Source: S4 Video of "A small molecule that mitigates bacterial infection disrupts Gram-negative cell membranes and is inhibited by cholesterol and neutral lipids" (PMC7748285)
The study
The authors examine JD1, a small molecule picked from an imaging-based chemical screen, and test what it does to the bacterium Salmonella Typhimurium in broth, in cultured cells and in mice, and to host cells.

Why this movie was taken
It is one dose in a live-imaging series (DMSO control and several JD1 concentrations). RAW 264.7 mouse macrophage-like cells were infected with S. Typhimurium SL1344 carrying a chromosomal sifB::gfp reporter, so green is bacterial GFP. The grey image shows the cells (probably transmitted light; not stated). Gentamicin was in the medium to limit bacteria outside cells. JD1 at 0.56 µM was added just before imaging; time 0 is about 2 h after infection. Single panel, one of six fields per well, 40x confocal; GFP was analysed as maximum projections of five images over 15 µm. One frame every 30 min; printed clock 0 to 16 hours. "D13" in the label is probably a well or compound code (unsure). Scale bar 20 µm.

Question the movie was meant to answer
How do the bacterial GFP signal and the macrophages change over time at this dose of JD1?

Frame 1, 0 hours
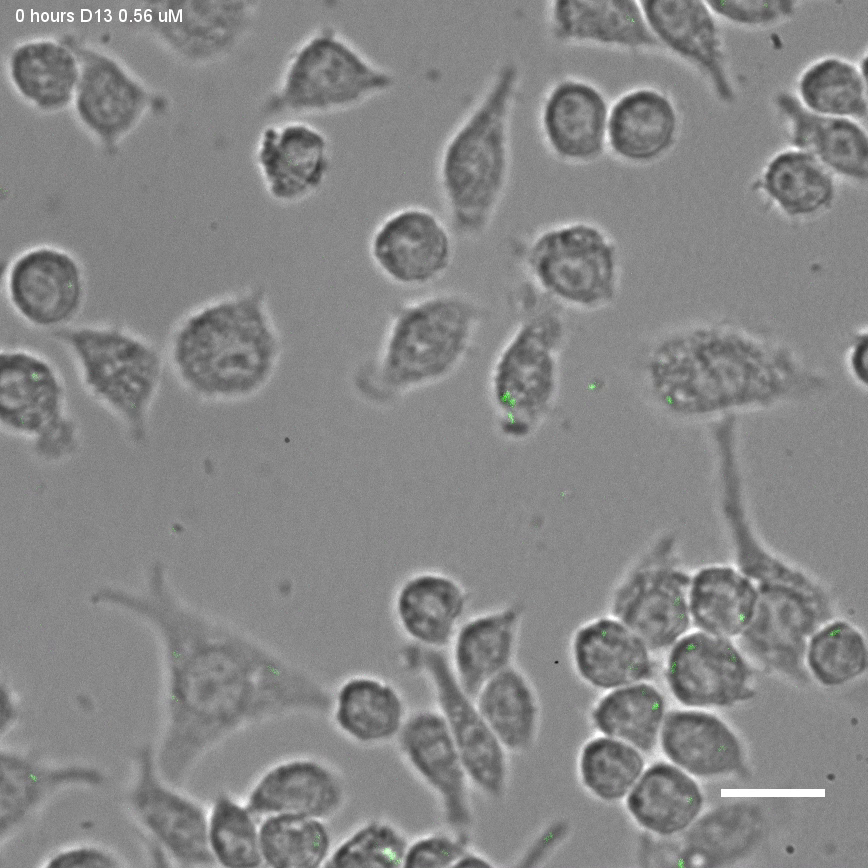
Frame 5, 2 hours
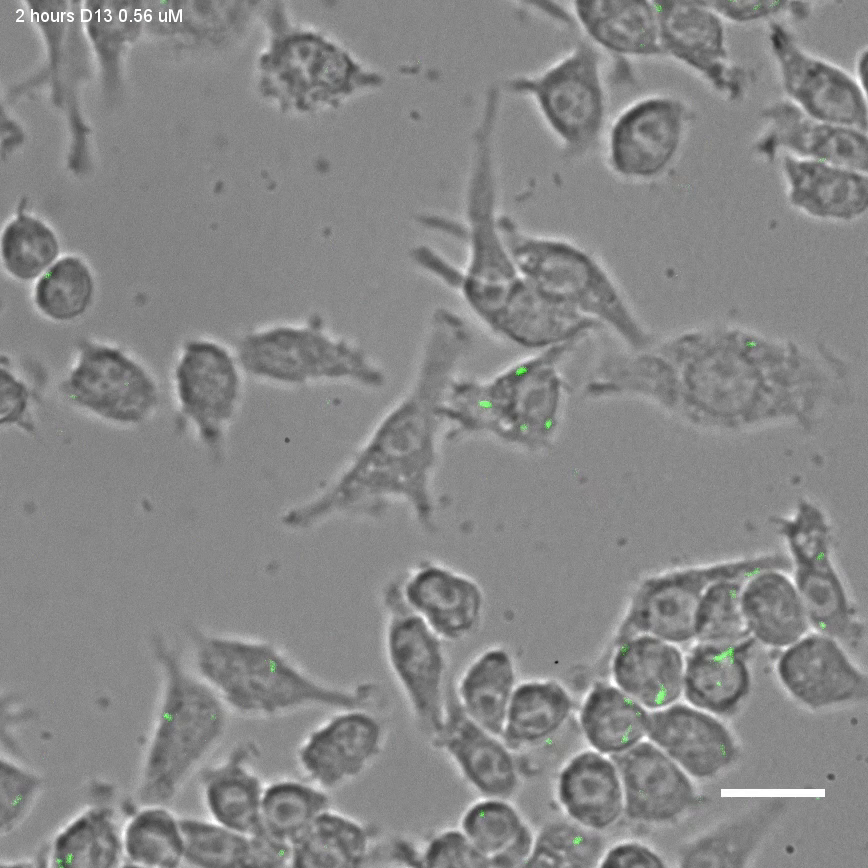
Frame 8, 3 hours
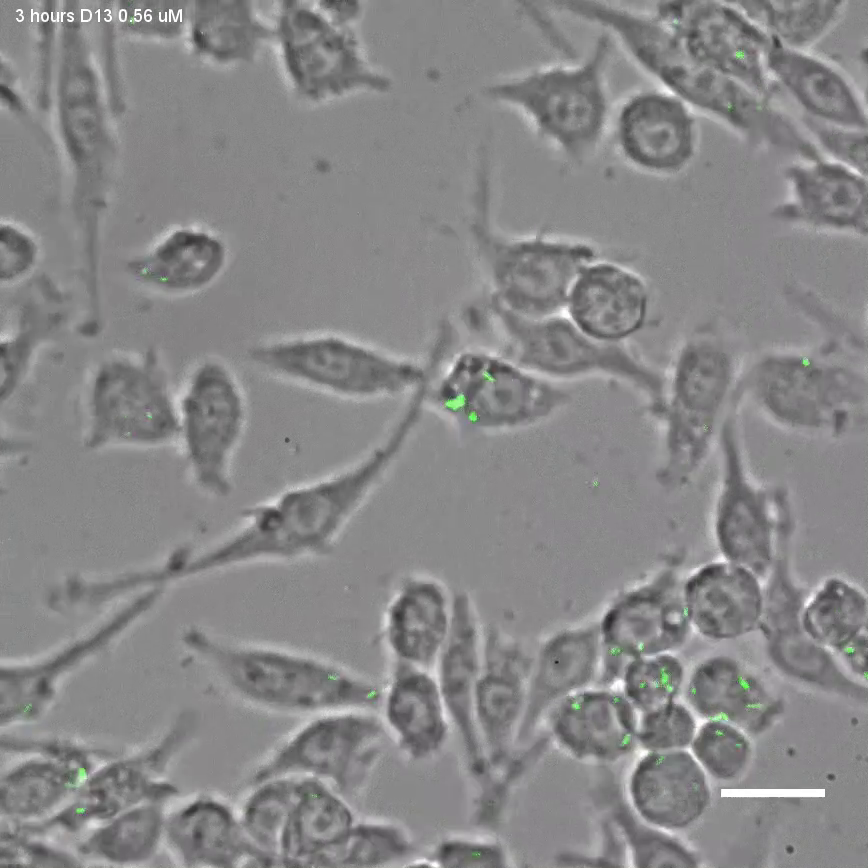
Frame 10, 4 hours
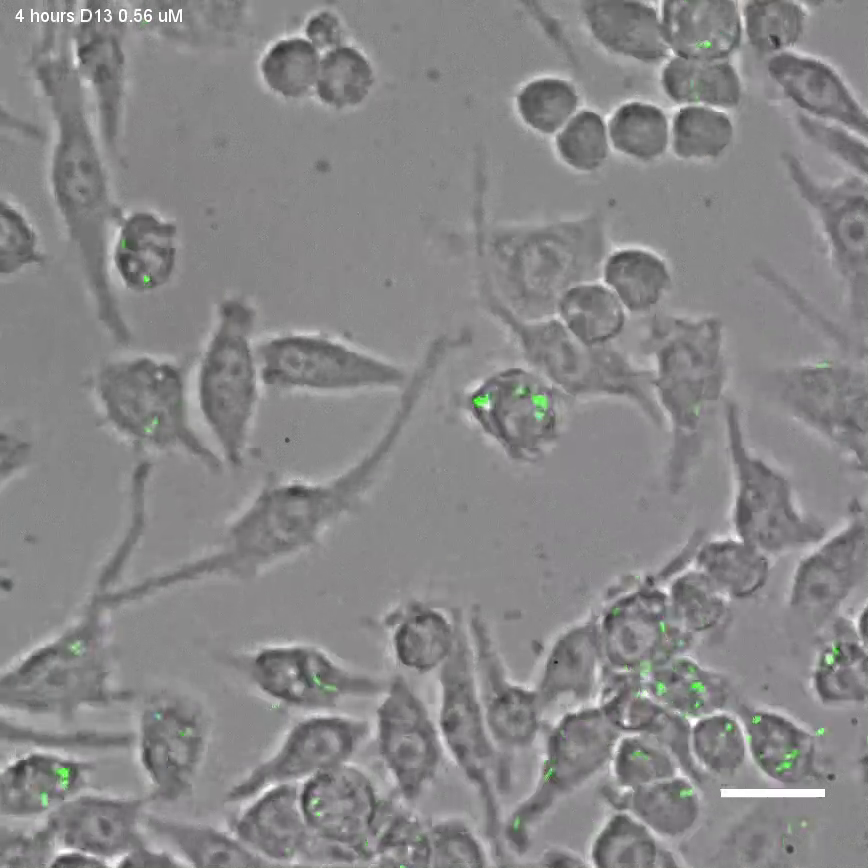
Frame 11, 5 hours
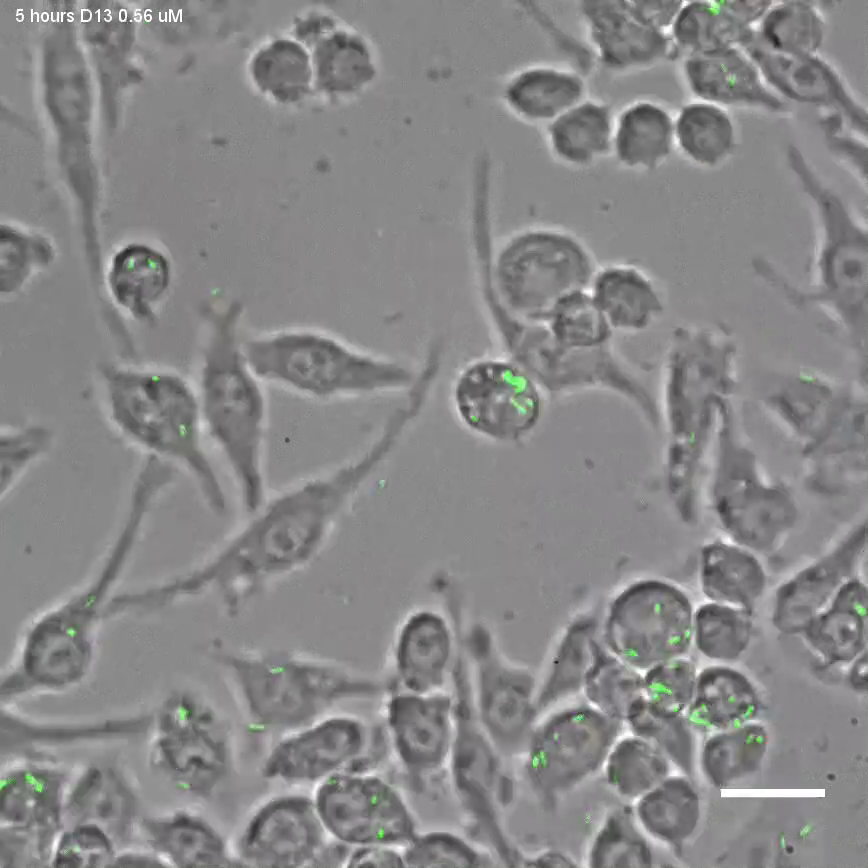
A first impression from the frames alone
Bacterial signal grows for about 8 h in the presence of JD1, then reverses without host lysis. Seen: sifB::gfp area rises to eight to nine times its start by about 8 h, is little more than half of that by 11 h, and under a third by 16 h, while macrophages multiply and do not burst in numbers. A drug present from time 0 might be expected to act from the start, but here growth or induction precedes decline. The notes record a peak at about 8-9 h at 0.56, 1.7 and 5 µM. If timing is nearly independent of dose, a host-side or bacterial change (lysosomal maturation, nutrient limitation, an envelope-sensitive state, SPI-2 shut-off) may set when bacteria become vulnerable, with JD1 only permitting it. That is inference. Slow drug accumulation, bleaching or reporter shut-off are alternatives.

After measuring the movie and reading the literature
Drugged Salmonella signal rises, then falls
Inside drug-treated macrophages the Salmonella green signal grows for about eight hours and then shrinks, a curve the source paper already plots for its three highest drug doses in this series; whether the shrinkage is bacterial death or a fading reporter was not tested.

What cannot be tested comes first. Drug was added at one time only, CFU were counted only at 18 h after infection, and no second reporter or bleaching control accompanies these movies. So the cause of the turn is open.

The turn itself is seen. At 0.56 uM JD1 the bacterial GFP area rises seven- to ten-fold to 8-8.5 h and then falls. Of 11 image blocks with enough signal, 9 peak between 6 and 11 h and all 11 end below 70% of their peak. The depth is uncertain: 20 to 46% remains, and a sharp frame at 15 h still reads 57% of the peak frame. Macrophages cover more of the field (0.48 to 0.85) and no wave of bursting is visible, but I did not count hosts.

Two of two other high-dose movies also rise and fall. At 5 uM the peak is 8.0 h (7.0-10.0), at 1.7 uM it is loosely placed (6.0-12.0), with only 6 of 16 blocks peaking at 6-11 h. DMSO and 0.06 uM end high; 0.18 uM is a plateau. Rod-sized objects peak as early as 2-2.5 h at 1.7 and 5 uM. Dose-independent timing is thus only roughly shown.

The drug does not wait eight hours. In three of three high-dose movies growth at 3-6 h is below DMSO (0.20-0.41 against 0.74 doublings per hour). Before 3 h no difference is secure. The peak is better read as a balance of gain and loss. Shared timing would follow if these doses saturate the sifB::gfp readout (IC50 0.12 uM), but CFU still fall across them and rpsM::gfp gives 0.61 uM. That gap also strengthens a reporter effect, which a reviewer raised.

A host clock has some support: DMSO growth slows at 6-9 h and small DMSO objects have a 7-8 h hump. But only 2 of 14 DMSO blocks peak at 6-11 h, rods merge into masses, and the spatial test was inconsistent.

The source paper already plots this. Fig 1G shows the three high doses peaking near 8 h and declining to a little over half, without comment in the text. S1 and S2 Figs give endpoints and broth data. Related papers, in the passages opened, give endpoints. The observation is real and in print; its mechanism is untested.

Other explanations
Not exclusive. (a) Reporter change (SPI-2 induction early, shut-off and GFP loss later), 35% as an important contributor. For: sifB is a SPI-2 reporter; reviewer raised it; sifB::gfp IC50 0.12 uM versus 0.61 uM with rpsM::gfp in RAW cells, a five-fold gap. Against: the authors say rpsM::gfp has raised background from extracellular bacteria; CFU are also lower at 18 h. (b) Infection-age or host clock, 15%. For: growth slows at 6-9 h also in DMSO and 0.06 uM (0.37, 0.16 doublings/h); DMSO small-object signal has a 7-8 h hump. Against: only 2 of 14 DMSO blocks peak at 6-11 h (6 of 15 at 0.06 uM); rods merge into masses; area outside dense-mass blocks has no common peak time (2 to 16 h). (c) Bleaching, 10% as sole cause. For: median rod brightness falls after about 3 h in DMSO and the other movies. Against: DMSO total rises through the same frame interval. (d) Focus or compression as sole cause, <5%: changes the depth of the fall, but Fig 1G, from projections of six fields, turns too. (e) Slow trapping of drug in acidic vesicles: untested for JD1; suggested for JAV1/JAV2.

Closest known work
PMC7748285 (source; opened): same experiment, Fig 1G plots the same rise and fall; it does not discuss the turn. Nothing about the curve is left as new; only a spoken-for cause is open. Opened in passages: PMC9223311 (D66), PMC9601186 (JAV1/JAV2), PMC6007937, PMC10746280: same assay, other compounds; the passages returned endpoint readings at 18 h and no live kinetics. PMC12782431: not opened, background on heterogeneous replication.

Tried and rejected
Compression or threshold as the whole cause: rejected, though both change the depth. A drug-independent turn in dispersed bacteria: hump at 7-8 h in small DMSO objects, not upheld outside dense-mass blocks or block by block. Peak at 8-9 h at every dose: not upheld at 1.7 uM (6.0-12.0 h); rod-sized objects peak at 2.0-2.5 h at 1.7 and 5 uM. Slower growth from 0-3 h, claimed in my first draft: intervals overlap, narrowed to 3-6 h. Full dose saturation, also in my first draft: weakened by S1 Fig. Searches for addition-time studies of this compound class found none.

